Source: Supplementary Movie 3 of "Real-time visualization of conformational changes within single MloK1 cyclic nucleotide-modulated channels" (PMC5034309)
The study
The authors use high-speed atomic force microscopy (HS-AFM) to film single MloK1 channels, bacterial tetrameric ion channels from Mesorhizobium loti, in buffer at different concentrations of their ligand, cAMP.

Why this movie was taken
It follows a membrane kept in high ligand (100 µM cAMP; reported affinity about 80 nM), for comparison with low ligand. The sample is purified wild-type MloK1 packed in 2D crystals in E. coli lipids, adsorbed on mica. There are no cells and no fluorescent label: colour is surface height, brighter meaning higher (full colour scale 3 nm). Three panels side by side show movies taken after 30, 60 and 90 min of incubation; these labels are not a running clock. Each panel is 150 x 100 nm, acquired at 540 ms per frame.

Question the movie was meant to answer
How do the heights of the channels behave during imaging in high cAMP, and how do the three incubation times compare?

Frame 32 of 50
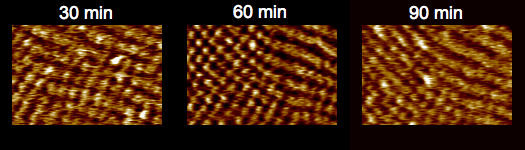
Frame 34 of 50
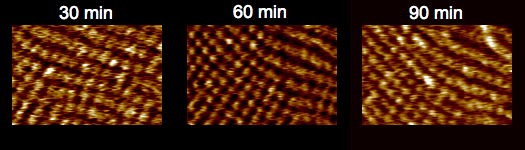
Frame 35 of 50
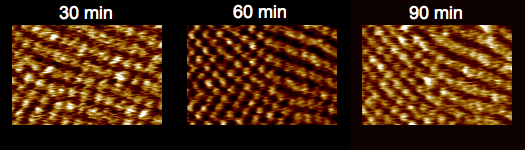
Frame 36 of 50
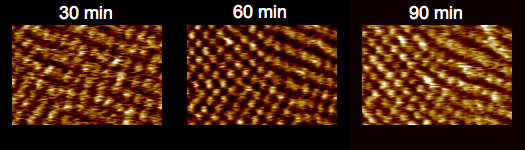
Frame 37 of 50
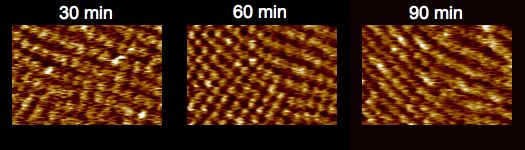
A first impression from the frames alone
One MloK1 channel holds a raised state for about 8.6 s in near-saturating cAMP, then returns to lattice level. Seen: this site stands out from frame 27, stays raised through the sheets up to frame 41 while lattice relief falls (30-31) and recovers (32-36), and is level by frame 43, when the lattice is sharp. The notes put entry and exit at one scan each. Neighbours do not follow, so shared tip contact does not explain it. Established: at about 1,000 times the reported affinity, an emptied site should refill quickly. Inference: either a ligand-bound channel can keep extended CNBDs, its binding is impaired, or the whole tetramer moved upward.

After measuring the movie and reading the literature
One ion channel stands tall, then settles back
In a membrane flooded with its ligand, one of 78 to 92 measured MloK1 channels rises about half a nanometre above its neighbours within one or two scans, stays up for 15 movie frames (about 8 seconds if the frames are consecutive) and drops back, whereas most height excursions in these movies last one or two frames.

What cannot be tested comes first. No ligand is visible, the raw data are not available, whether the 50 frames are consecutive is unknown, and only one clean event was found. The cause is therefore inference.

MloK1 channels carry four cyclic nucleotide-binding domains that lie low when cAMP is bound. The first reader saw one channel stay raised in 100 uM cAMP and return. That is real. After conversion to approximate height and subtraction of neighbours, the site at (45,16) steps from -0.07 to 0.44 nm at frame 28 and back after frame 42: 15 frames, 8.1 s at the stated rate. It is 1 of 92 sites. The step explains 62% of the variance, against 38% at the next best site and at most 46% in 500 shuffles. Eleven changes of the measurement leave the window and its first rank unchanged. Smooth drift fits worse, and registration, saturation and lattice relief do not explain it.

It is uncommon. At 100 uM, 2 of 207 site-traces pass with both edges inside the clip, and the second is weak; at 10 nM 4 of 168 pass, none as clean. Against a general long state, Movie 1 shows only 1-2 frame runs, and in the main movie's most variable sites 32 of 41 excursions last 1-2 frames. The matching channel in the 90 min panel is raised for most of that clip, with a short return; the match was supported by lattice positions and heights.

The paper's text gives dwells of one or two frames at all cAMP levels, yet its 10 nM kymograph has long bright stretches and a 100 uM trace stays raised through most of two scans. The phenomenon is plotted but not analysed.

The puzzle that an emptied site should refill at once is weakened by the authors' model, in which an empty domain with its lid closed cannot rebind quickly. I favour this (about 0.45), though their model expects such a domain to blink rather than stay up. An occluded unbound HCN2 domain is left at 0.15 per s, an analogy only. Averaged fast blinking remains possible: the plateau is no noisier than the low state, but the site is noisier than most in both states. A whole-tetramer lift cannot be separated.

Seconds-long height states of single channels are known from HS-AFM of CorA. What remains new is one resolved rise and return in one MloK1 channel at saturating ligand.

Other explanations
1. Fast blinking averaged into an apparent plateau (about 0.25). The authors say dwell times are below about 0.1 s. Coarse averaging is disfavoured because up SD (0.15 nm) does not exceed down SD (0.20 nm). But both exceed those of most sites (82nd and 97th percentile), so some hidden blinking in both states remains possible, and averaging faster than the few tip passes over a channel is not excluded.
2. Whole tetramer or local membrane moved up, for example from the opposite-facing partner on mica (about 0.2). The change is confined to one molecule, against a broad bulge; a single-tetramer lift is not resolvable.
3. Ligand-bound channel with extended CNBDs, or impaired binding (about 0.07). Not testable here; permanent damage is unlikely because the height returns.
4. Noise, drift, saturation or shared tip contact (under 0.03): tested and excluded. Site-specific tip-triggered release stays possible and fits the best explanation (the paper says tapping opens the lid).
5. Dwell misjudged because the file has 50 frames while the paper analysed about 500. Not settled. If the clip is thinned, the elapsed time is longer but a brief dip between frames could be missed, so an unbroken plateau would not be shown. Fig. 5c traces of about 33 s (read by eye) resemble a consecutive clip.

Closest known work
Nearest: PMC5034309 (source, opened). Same channel and movie, single-channel height switching at 100 uM, slow-lid model. Differs: states 1-2 frame dwells and gives no dwell statistics.
PMC6927688 (CorA HS-AFM, passages opened). Same method; single channels step between low and high states, idealised with STaSI; early after depletion the low state averages about 60 s, almost twice the high state. Differs: other protein, Mg2+, at depletion not saturation.
PMC5115869 (HCN2 CNBD single-molecule binding, passages opened). Same domain family; binding-incompetent unbound state lasting seconds. Differs: ligand, not height, was watched.
PMC6162275 (SthK HS-AFM, passages opened). CNBDs approach the membrane with ligand; the passages returned gave no single-channel dwell data.
Kowal 2014 and Mari 2011 on MloK1 were sought but not returned; known only as cited.
Left as new: one time-resolved entry and exit of a raised plateau of about 15 frames in one MloK1 channel at saturating cAMP.

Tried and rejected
Immediate upper-left neighbour (60,14) as the site: no step. Drift, Gaussian rise and polynomial trends: worse BIC. Coupling to lattice relief or frame height: none. Saturation: none. Compensating fall of neighbours (at most -0.19 nm after subtraction, partly forced by it): not claimed. One-row slip in the 60 to 90 min match: first close (0.65 against 0.70), then clearly worse when peak positions and heights were fitted. The paper's max-minus-min metric rises only from 2.39 to 2.71, a smaller change than mine; its box takes in neighbours. Two time scales as a general property: narrowed, because only 1 clean plateau was counted. An earlier reading of the 10 nM site (40,79) as a full repeat was withdrawn: uneven and no unbroken long run. Matching the 60 min panel to Fig. 3d by eye was unconvincing and is not used. Whether the frames are consecutive could not be settled. A check was an empty script.

